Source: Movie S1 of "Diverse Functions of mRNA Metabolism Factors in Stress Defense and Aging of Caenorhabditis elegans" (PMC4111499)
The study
The authors follow two kinds of cytoplasmic RNA-protein granules, processing bodies and stress granules, in somatic cells of living adult worms. They also use mutants and RNAi to test what genes linked to these granules do in development, fertility, lifespan, movement and stress survival. Among these genes are tiar-1, tiar-2 and tiar-3, worm relatives of the human RNA-binding proteins TIA-1/TIAR.

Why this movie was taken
It is the wild-type reference (strain N2) for a companion movie of tiar-1(tm361) mutants of the same age. It shows N2 at day 6 of adulthood, at 25°C, on a plate seeded with OP-50 bacteria as food. It was taken with a Leica M205 FA fluorescence stereoscope and a DFC340 FX camera. The picture is a single greyscale panel; no fluorescent marker is mentioned for it. There are 44 frames; the frame interval and scale are not given, and no clock or scale bar is visible in the first and last frames.

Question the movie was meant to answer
How does a wild-type worm move at day 6 of adulthood, for comparison with a mutant of the same age?

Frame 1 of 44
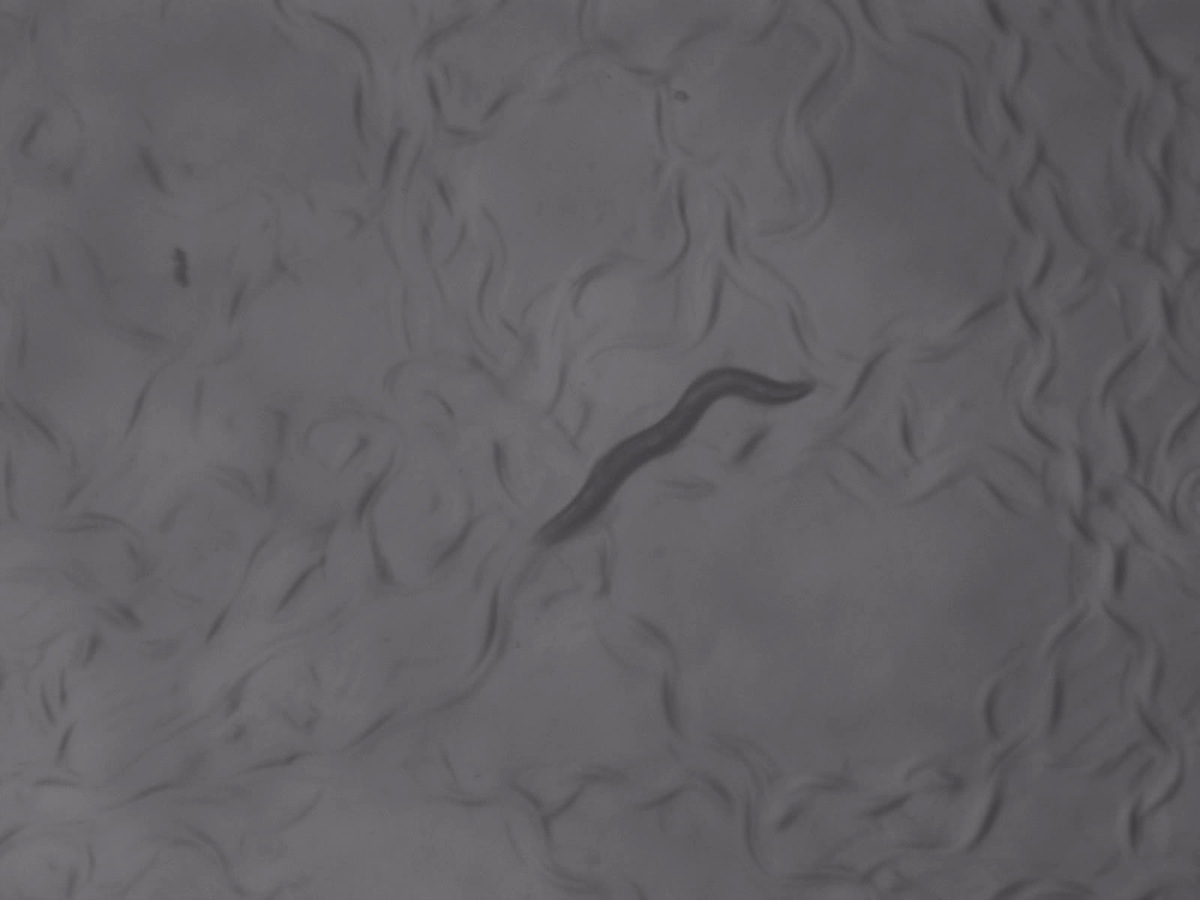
A single adult hermaphrodite (the usual sex in N2 cultures) lies on a lawn of OP-50, and its whole neuromuscular system is what the movie tests. In *C. elegans*, four strips of body-wall muscle run along the body beneath the cuticle. Cholinergic motor neurons contract one side while GABAergic neurons relax the opposite side, and stretch feedback helps pass each bend along the body. The worm crawls on its side, so dorsal-ventral bends push against the agar in the plane we see, and the pressurised, elastic body restores its shape between them.

From other work, this machinery declines with age: transmitter release from motor neurons falls from about day 7, while muscle responsiveness holds until about days 11 to 15 (PMC3895751), and 25°C speeds aging. The movie asks how much coordinated movement wild type keeps at day 6, as the baseline for *tiar-1* mutants; RNA granules themselves are not visible here.

The worm now holds a shallow S, with its sharpest bend near one end and a straighter stretch behind it, so its muscles are set in alternating bends rather than limp or coiled. The dense body, probably gut granules and reproductive contents, blocks the transmitted light. Sinuous grooves in the lawn record earlier crawling, though not necessarily all by this animal. One still frame cannot show whether it is moving, or which end leads.

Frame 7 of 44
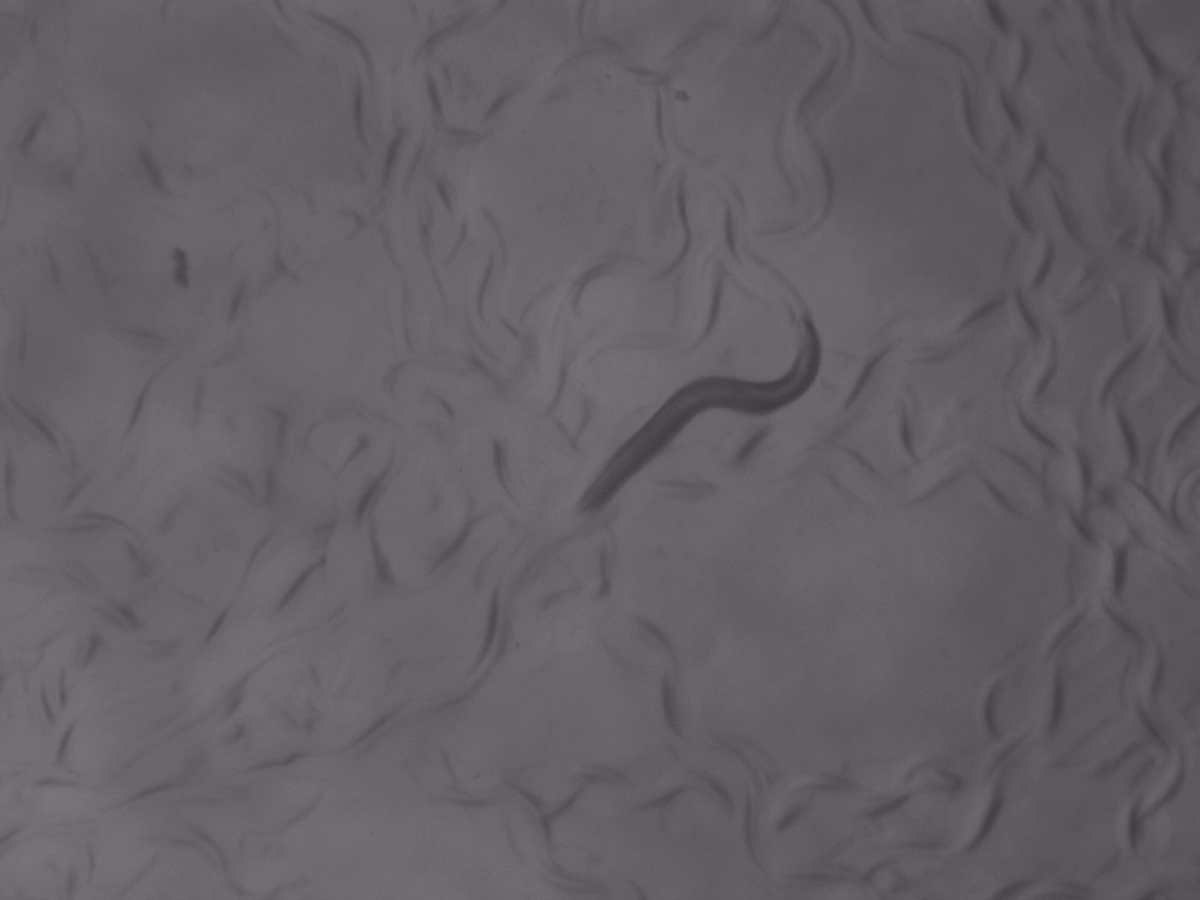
The worm is crawling, and its motor circuit is deepening a new bend at the leading end. The muscles there contract on the side opposite the first bend, curling the tip into a deep hook. The older bend shifts backward along the worm by about 20% of a body length while the trailing end advances about 16%, so the body slides through a bend that slips back only slightly on the agar. Roughly three-quarters of the wave's motion becomes travel.

The leading end is probably the head: its tip swings inward, outward and inward again as the bend deepens, like the head-muscle steering known in foraging worms. A reversal led by the tail is not excluded. The tip has now met an old groove, which may help guide it, though chance contact is possible.

The rear half straightens as it follows, so bending is strongest in front. The pace is modest until frame 6, a little over 2% of a body length per frame, then roughly doubles at the last step. Day-6 wild type clearly retains alternating, propagating muscle activity; without a frame interval, speed cannot be judged in real units.

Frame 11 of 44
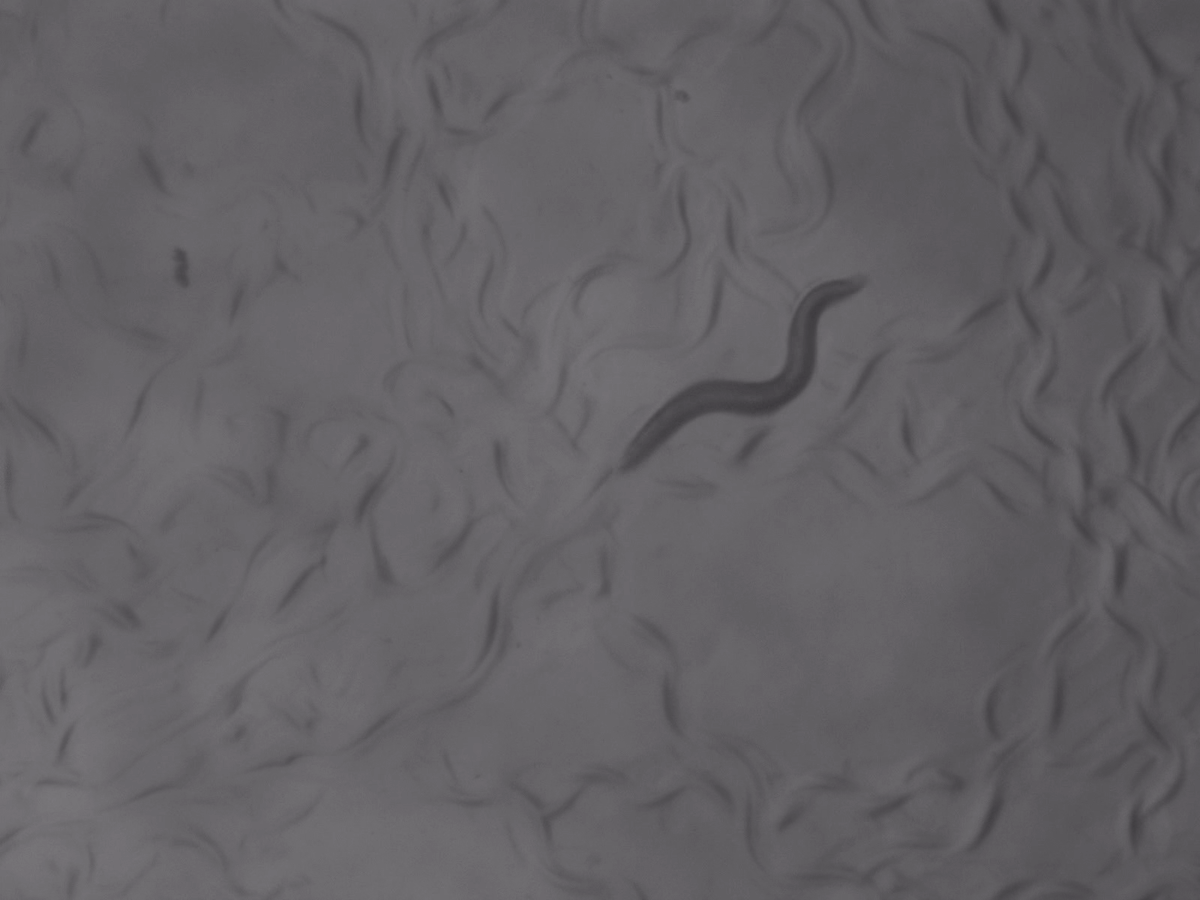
The head motor circuit has switched sides, near frame 9: the muscles that made the hook relax while those opposite contract, so the tip first straightens, then bends the other way. This reversal starts a new half-wave, and three alternating bends now lie along the body.

The worm has also sped up. The trailing end advances about 17% of a body length in four frames, over 4% per frame and nearly twice the earlier pace. The bends run backward along the body about twice as fast as they did in the opening frames, and slip only slightly on the agar, so the extra speed comes from a faster travelling wave that still grips. The bends are also spaced wider than at the start, each half-wave spanning about 30% of the body, so each carries the worm farther.

The tip turns away from the old groove onto smoother lawn, which weakens the idea that the groove was steering it. The leading end tapers to a paler tip, as expected where the pharynx lies ahead of the granule-rich gut, and a faint thin line trails the other end, possibly the tail spike or a fresh track. Both favour forward crawling. The rear remains less bent than the front, but it now enters the older curve, so the wave is reaching it.

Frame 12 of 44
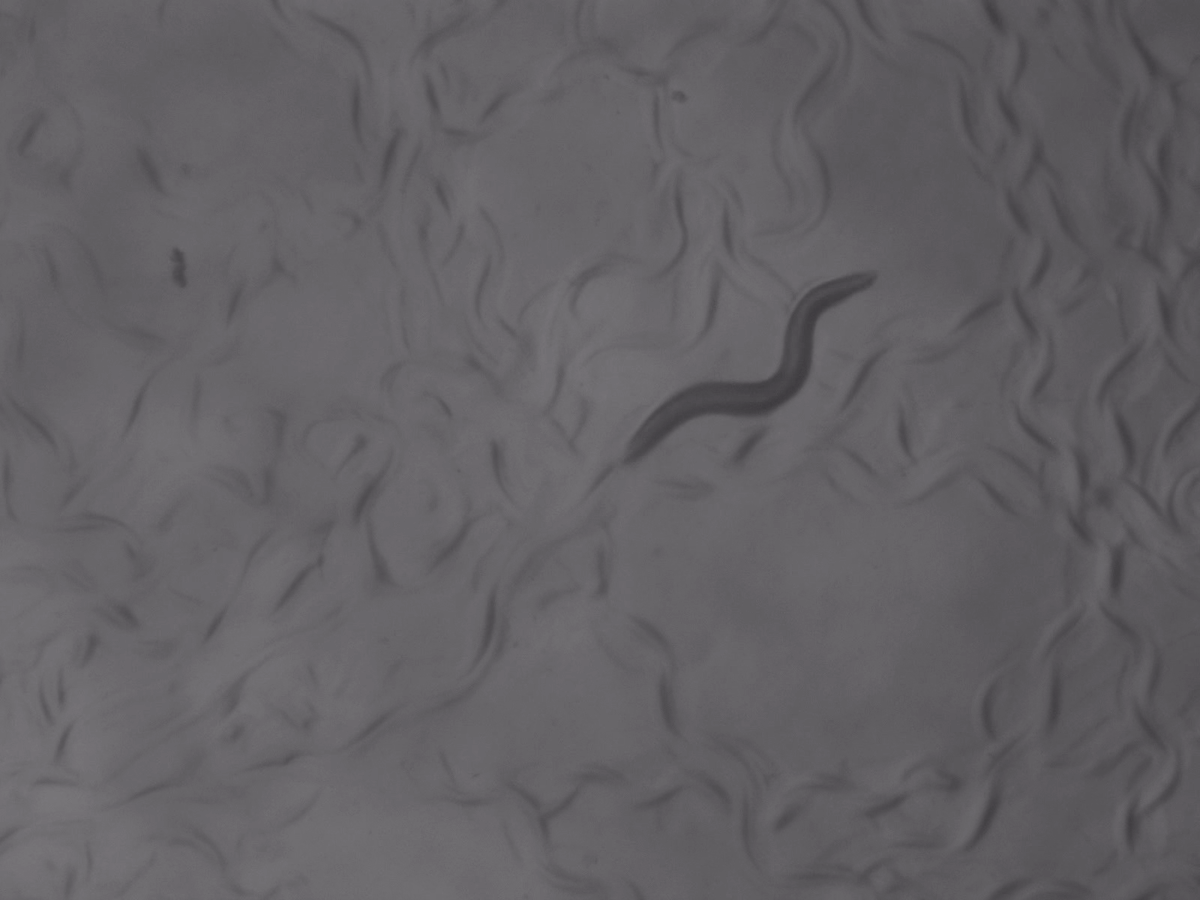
The forward wave carries on, but the step is shorter. The worm advances about 2.7% of its body length in this single frame, against more than 4% per frame over the previous four. The motor circuit is still driving continuous crawling, and one step is too little to say whether the faster bout is ending. The middle bends nearly hold their place on the agar while the body slides through them, and the rear follows the same curved path, still with little slip.

At the front, the newest bend eases slightly as the head straightens and points more nearly along the direction of travel. The muscles on the inside of that bend are probably relaxing while the opposite side gains tension, either as a small steering swing or as the start of the next half-wave. One frame cannot separate these.

The faint line behind the tail stays on the lawn as the worm moves away, so it is more likely a track than the tail spike, which still fits forward travel.

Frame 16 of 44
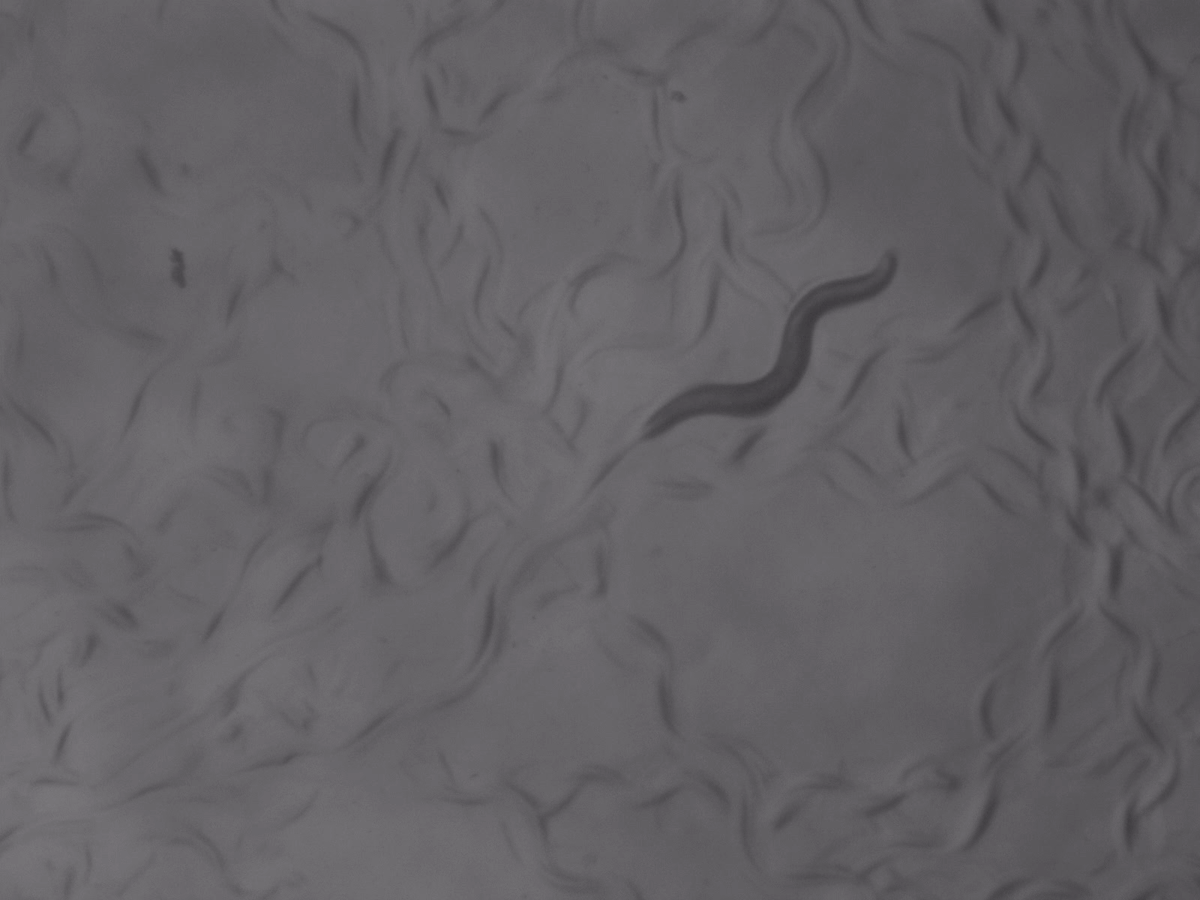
The head motor circuit has now switched sides again, starting another half-wave. The worm first turned its head slightly further into the existing front bend, then reversed it within about two frames into a small hook toward the opposite side. This settles the question left at frame 12: the easing seen then was a brief head swing, and the true switch came later. The muscles now shortening at the tip are probably on the same side as those holding the mid-body bend, as alternation along the body predicts.

Behind the head, the older bends stay almost fixed on the agar as the body slides through them, and the tail leaves a thin track along its path, strengthening the track interpretation. The tail advances about 9% of a body length over four frames, half the pace of frames 7 to 11, so the fast bout has ended and the worm is back near its opening pace. The bends also travel backward along the body about half as fast, so a slower wave rather than lost grip explains it. Propagation remains coordinated, with no pause or reversal.

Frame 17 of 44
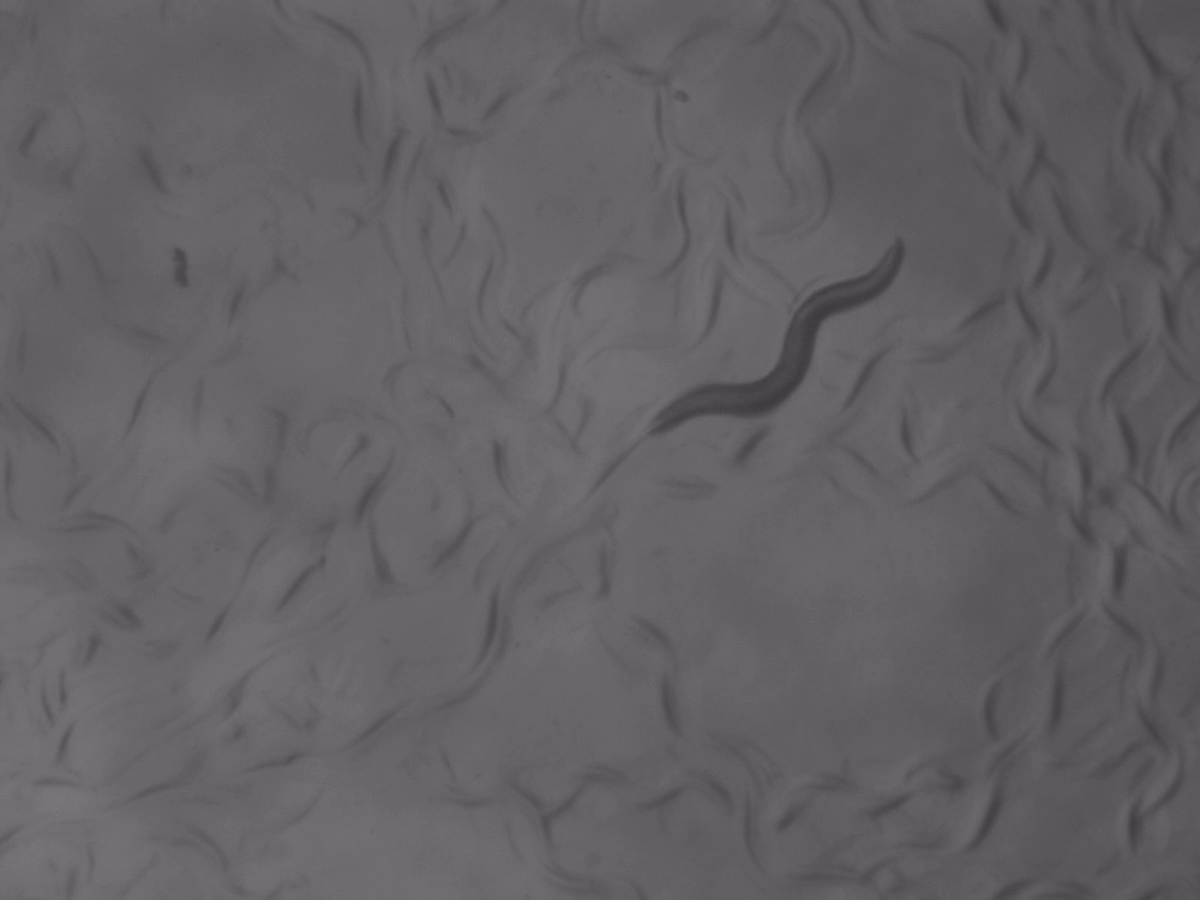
The new half-wave begun at frame 16 is passing from the head tip into the neck. The compact hook has opened into a longer, smoother bend on the same side, so more of the anterior body is now curved. Muscles just behind the head are probably joining the contraction while the extreme tip eases. Neck motor neurons may be relaying the bend through stretch feedback, though the body also simply slides forward into the curve its head has laid down.

The head tip extends about 4% of a body length and the tail about 2%, after allowing for a slight shift of the whole field. The difference probably reflects the head unfolding rather than the body stretching, and the tail's step matches the reduced pace of the last few frames. The two older bends nearly hold their places on the agar, so crawling remains forward and coordinated with little slip.

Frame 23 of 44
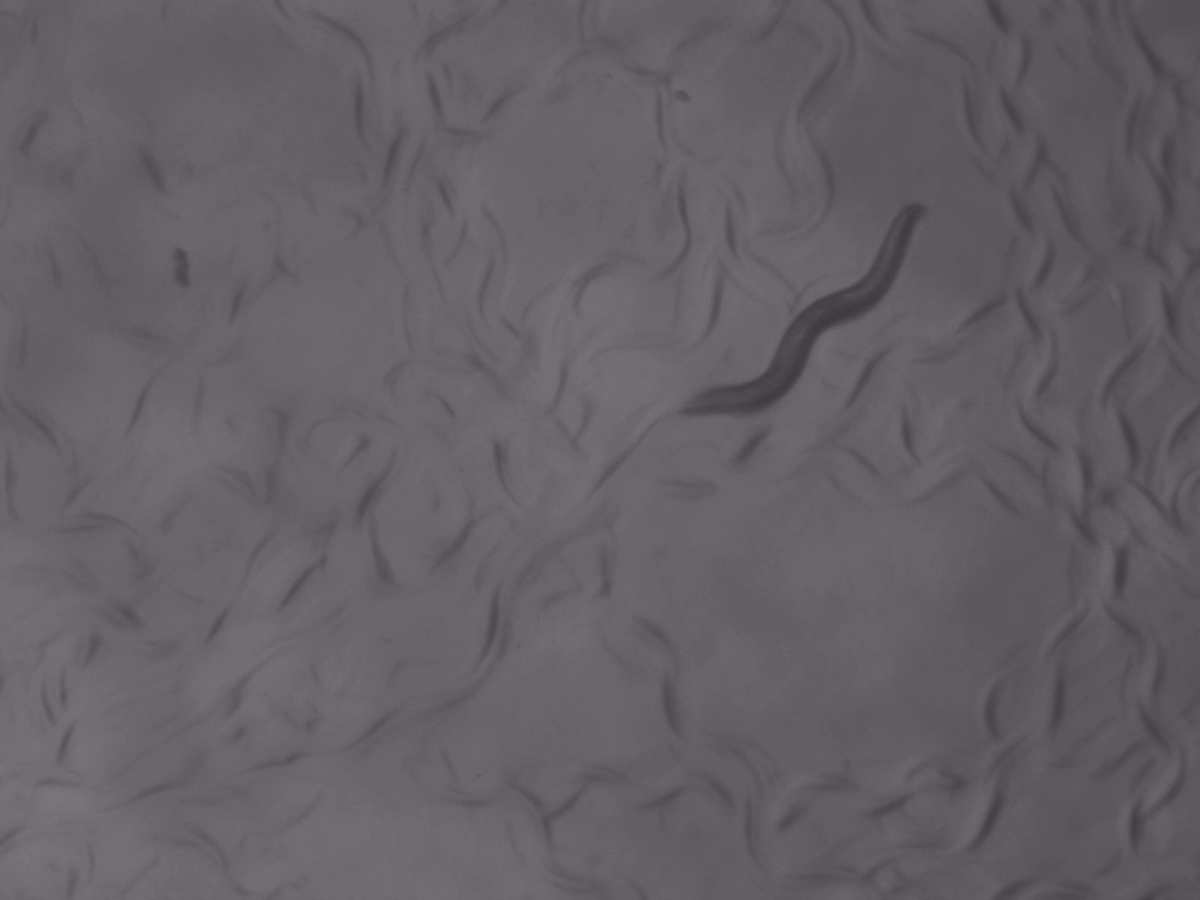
The worm keeps crawling forward, but its wave stays slow and has flattened. The tail advances about 11% of a body length over six frames, a little under 2% per frame: less than half the pace of frames 7 to 11, and close to the pace at the very start. There is no reversal. The newest bend settles into the neck while losing about a third of its angle, and the mid-body curve ahead of the tail also becomes shallower, with the body pulling slightly inside its former outer curve. These front bends slip back over the agar by 4 to 7% of a body length, so they are no longer held quite so firmly. The bends are also packed closer, about a quarter of the body each.

Weaker muscle activity on each side would explain the shallow bends. Lower motor drive is a probable source, as in worms that slow on bacteria through dopamine (PMC3374838), but muscle fatigue or age-related decline could look the same, and a short change of pace cannot tell them apart.

In the last frame the head tip hooks away from the neck bend. This may be a foraging flick or the start of the next half-wave; either way, head muscles still switch sides.

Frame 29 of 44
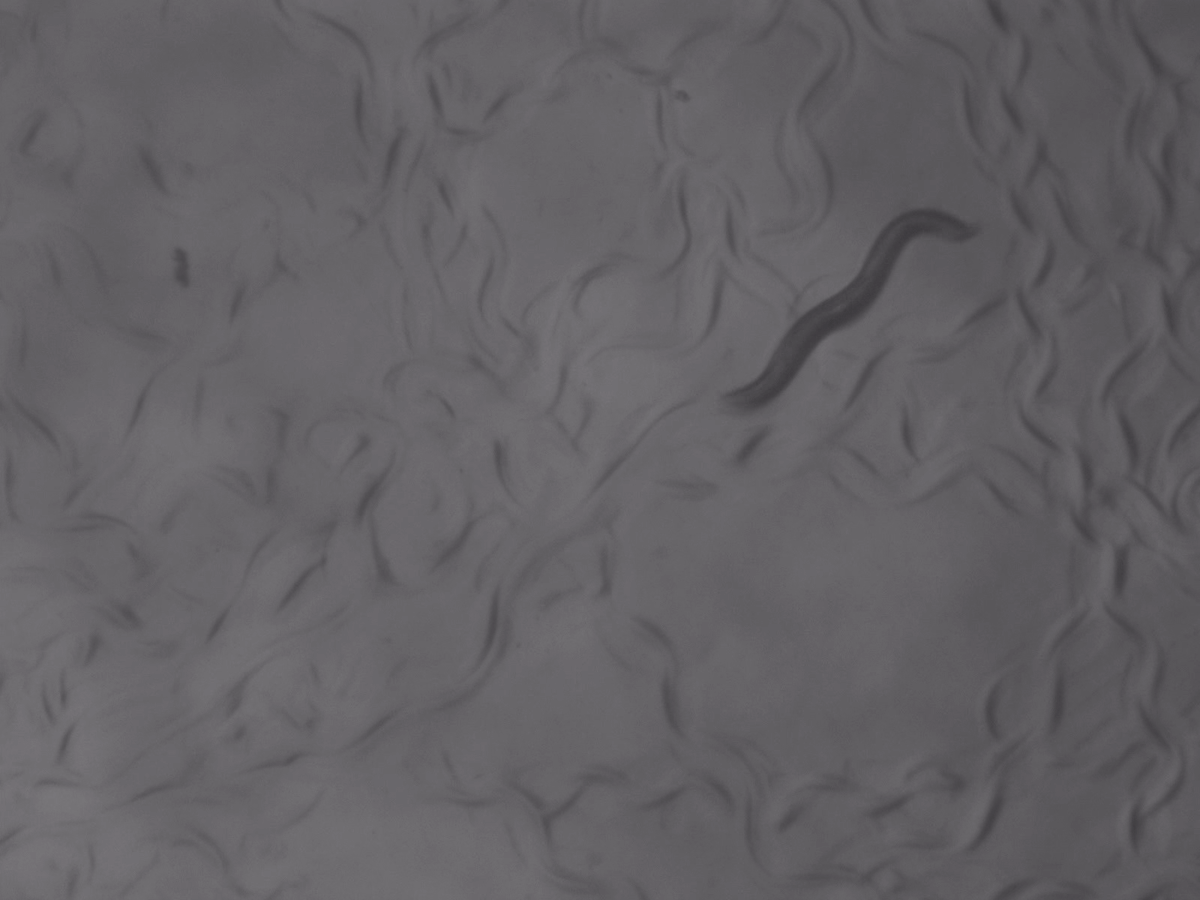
The head circuit has committed to a new half-wave, which answers the question left at frame 23. The hook begun there partly unbends near frame 25, as the tip swings back toward the line of travel, bends again, eases once more near frame 27, and is deepest at frame 28. Meanwhile the neck bends steadily on the same side until head and neck form a broad arch. Small foraging-like swings of the tip probably rode on the slower rhythm that drives crawling, with the muscles on the inside of the arch shortening and recruitment spreading into the neck.

The tail advances about 13% of a body length over six frames, only slightly more than in the previous interval. The worm is still crawling slowly forward, without a reversal. The two bends along the mid-body are now very shallow, each having lost angle as it moved backward from the head. The oldest bend, in contrast, has reached the tail and still curves it clearly. So the two newer waves weaken as they travel, but an earlier, deeper one did not. A passing drop in motor drive fits this more easily than rear muscles that cannot bend, though the frames cannot show muscle activity. Wave initiation at the head remains intact.

